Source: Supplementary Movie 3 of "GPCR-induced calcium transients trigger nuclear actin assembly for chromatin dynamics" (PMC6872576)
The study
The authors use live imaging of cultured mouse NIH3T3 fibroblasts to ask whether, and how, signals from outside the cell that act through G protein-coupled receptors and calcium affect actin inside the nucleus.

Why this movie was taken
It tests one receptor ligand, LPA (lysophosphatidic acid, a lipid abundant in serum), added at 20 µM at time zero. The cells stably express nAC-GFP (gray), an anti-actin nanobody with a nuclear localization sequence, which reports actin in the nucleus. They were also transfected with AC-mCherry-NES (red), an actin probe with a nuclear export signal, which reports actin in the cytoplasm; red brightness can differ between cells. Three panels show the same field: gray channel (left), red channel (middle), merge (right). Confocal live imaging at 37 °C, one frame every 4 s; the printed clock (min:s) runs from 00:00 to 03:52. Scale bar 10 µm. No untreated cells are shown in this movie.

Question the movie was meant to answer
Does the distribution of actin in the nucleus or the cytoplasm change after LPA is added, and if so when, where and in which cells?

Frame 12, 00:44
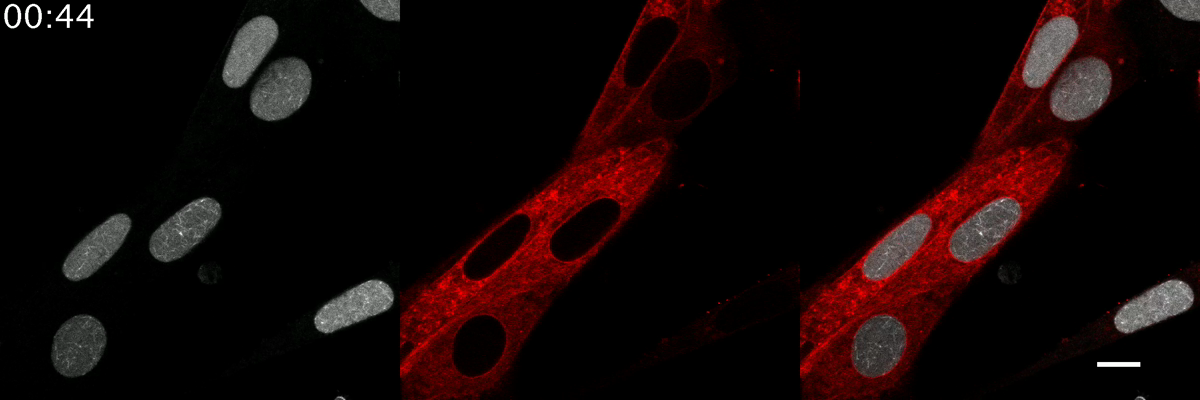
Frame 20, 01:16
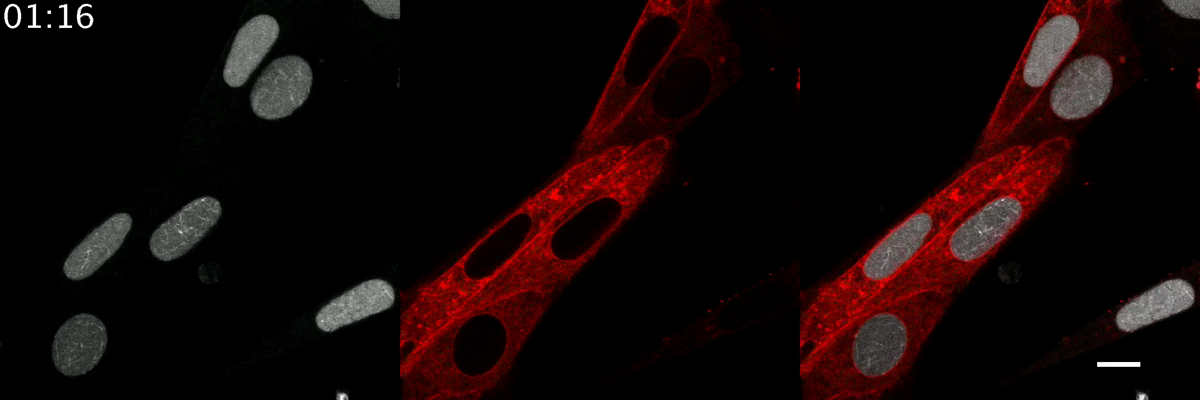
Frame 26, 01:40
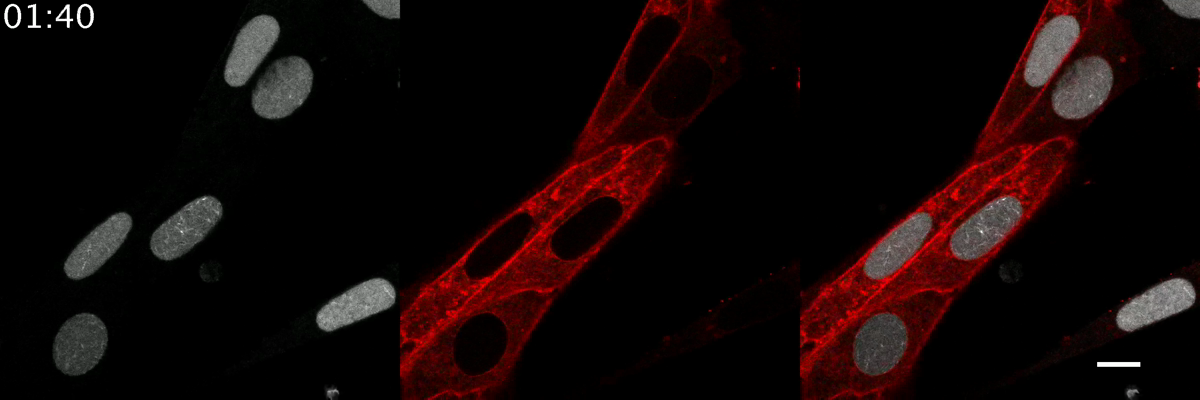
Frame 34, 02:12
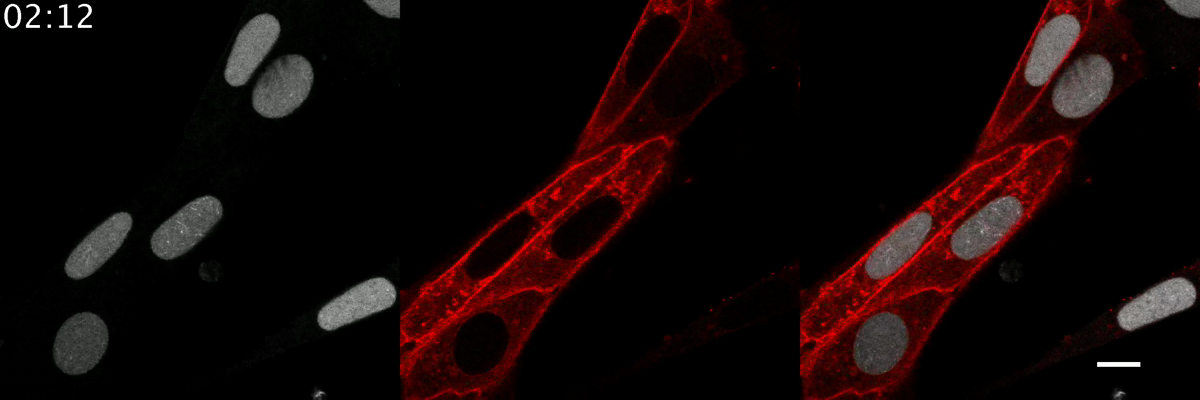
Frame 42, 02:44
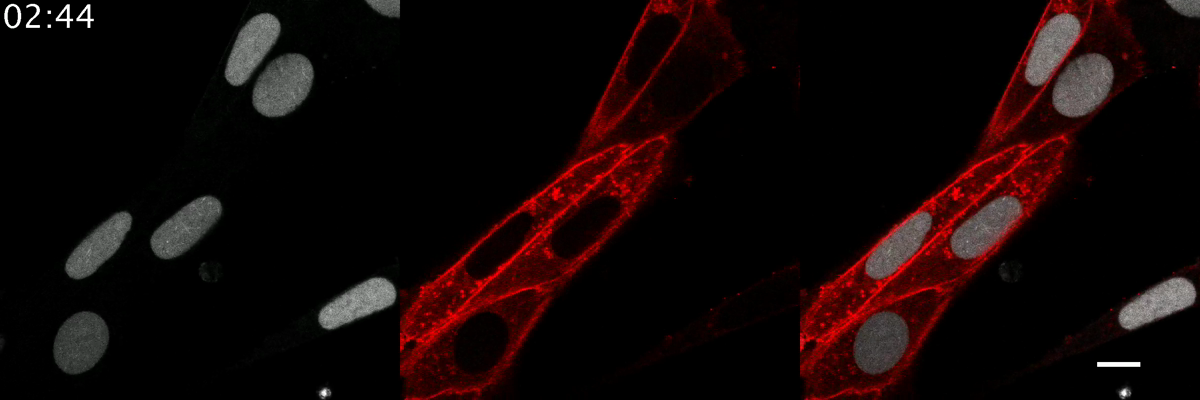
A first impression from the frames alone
The cortex rebuilds while nuclear filaments in the same cell are still near their peak. Seen: AC-mCherry-NES starts to redraw the central contact at about 00:56 and forms a continuous line by about 01:28 to 01:40. nAC-GFP strands in the adjacent nucleus stay bright past 01:40 and lose most contrast only by about 02:12 to 02:28. Established: calcium-triggered actin shifts in other cells reverse within minutes. Inference: one shared calcium pulse does not by itself set both recoveries. The nucleus may keep calcium or formin activity longer, have less effective severing, or need longer to dismantle bundled filaments. The order is clear for this nucleus but closer to simultaneous in the others.

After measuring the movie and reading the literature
Cell edge recovers before nuclear filaments, once
In one LPA-treated mouse fibroblast the actin line at the cell contact came back about 20-30 seconds before half of the nuclear filament signal was lost, but two neighbouring cells show no clear lag and most resolved cells in other movies show the opposite order, so this is not a rule.

The tests that would decide the mechanism (calcium per compartment in these cells, volumes, filament turnover) cannot be run on this file, and the repeat test went against a general rule.

LPA makes these fibroblasts move actin from cortex to cell interior while filaments form in the nucleus; both reverse within two to three minutes. The first reader saw the contact line of the right central cell return while its nuclear strands were still bright.

That order is real in this cell. Contact contrast falls to a minimum at about 20 s, rises clearly from about 52-60 s and passes its starting value near 90 s. Nuclear texture peaks at 56 s and halves at 111-115 s. Four versions of the paired comparison give lags of 18-32 s, with at least 99% of resamples positive. By the time the line is complete, 65-74% of the nuclear excess remains, so 'near peak' describes only the start of rebuilding.

It is 1 of 3 cells. The left and lower-left cells show no resolved lag, and the top-right and lower-left nuclei fade, if anything, before their perinuclear actin (unresolved).

In Movie 1 (A23187, same probes) 3 of 3 nuclei halve at 101-105 s, about 65 s before the perinuclear red; three free edges half-recover to plateau at 127-152 s, although one of them, measured to baseline, gives 88 s, and the contact is about level with the nuclei. Frames show cleared nuclei with a bright red rim. By the weaker proxy, Movie 10 (LPA) is nucleus first in 4 of 6 cells, Movie 8 (A23187) in 2 of 6, and Movie 15 (LPA) cytoplasm first in 2 of 5; all others are unresolved. Over five movies: 3 cytoplasm first, 9 nucleus first, 11 unresolved.

Published calcium-mediated actin reset explains the cortical part, and Fig. 2e already shows nuclear F-actin outlasting calcium by about this interval under other drugs. One pulse with two delays is enough for this cell (inference). It does not by itself explain Movie 1's reversal, and neither do longer nuclear calcium or slower severing as general rules. The reader's mechanism therefore remains undecided.

The paper shows the movie, but its text, Figs 1-3 and Supplementary Fig. 2 do not time cytoplasmic recovery. The nearest opened paper, PMC5140269, leaves only the nucleus-against-cytoplasm timing as new, and here it is inconsistent and small in number.

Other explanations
1. Longer nuclear calcium or formin activity (about 10%). For: under A23187, nuclear GCaMP falls about 10 s after cytosolic in Fig. 2e. Against: no difference with thapsigargin; in Movie 1, also A23187, the nuclei clear first in 3 of 3 cells. Untested for LPA.
2. Slower severing, bundling or nAC stabilisation in the nucleus (about 10%). For: the right nucleus has the strongest texture of this field and is slowest. Against: Movie 1's left nucleus is far more filamentous (0.38 against 0.13) yet clears by half at 105-107 s. Turnover untested.
3. Metric or plane artefact (about 20%). Contrast and texture are unlike measures, one plane, one shared contact, one clear cell. Against: four contact measures agree in sign.

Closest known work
Nearest: PMC5140269 (Wales 2016, CaAR; opened, passages). Same: cortical loss, perinuclear gain and reversal within minutes, INF2- and calcium-driven, GPCR-evoked; ER and cortex change with no apparent delay. Different: intranuclear filaments not compared in the passages read. Left as new: only the timing of nuclear filaments against cortex or perinuclear actin in the same cell.
PMC6872576 (source, opened): nuclear F-actin outlasts calcium (Fig. 2e); no cortical timing.
PMC11549082 (SUN2/INF2; opened, passages): nuclear filaments gone in 2-4 min after A23187; no cortex comparison found.
PMC13254598 (2026; opened, passages): EGF/IP3 transient nuclear actin; no such comparison found.
PMC10171864 (ARPC5, abstract only): nuclear and cytoplasmic actin bursts separately controlled in T cells via Arp2/3.
PMC12868199 (ERM and actin rim, abstract only).

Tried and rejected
- My own first proxy counts (Movie 15 cytoplasm-first 4 of 4; Movie 10 nucleus-first 5 of 6) were withdrawn: with resampling only 2 of 5 and 4 of 6 are resolved. Two of those 4 Movie 10 cells have very weak nuclear texture (peak/end 1.04-1.06).
- Movie 1 edges, half to plateau: 152, 127, 147 s, all after the nuclei. But the lower-right edge measured to baseline is 88 s, before the nuclei, and the cell-cell contact is noisy (109 or 123 s), about level with them.
- Right and lower cells' free edges here: ridge shifts up to 6 px; not used. Left outer edge: weak dip. Left cell and top-left cell: no usable perinuclear rise (amplitude 1.00, 1.07).
- Movies 8, 10, 15: no clean cortex; red is merge minus gray, 5 s sampling; weak evidence.
- Bleaching, saturation, duplicate frames, drift: rejected.
- Missing tests that cannot be run: calcium in these cells, volumes, filament turnover.

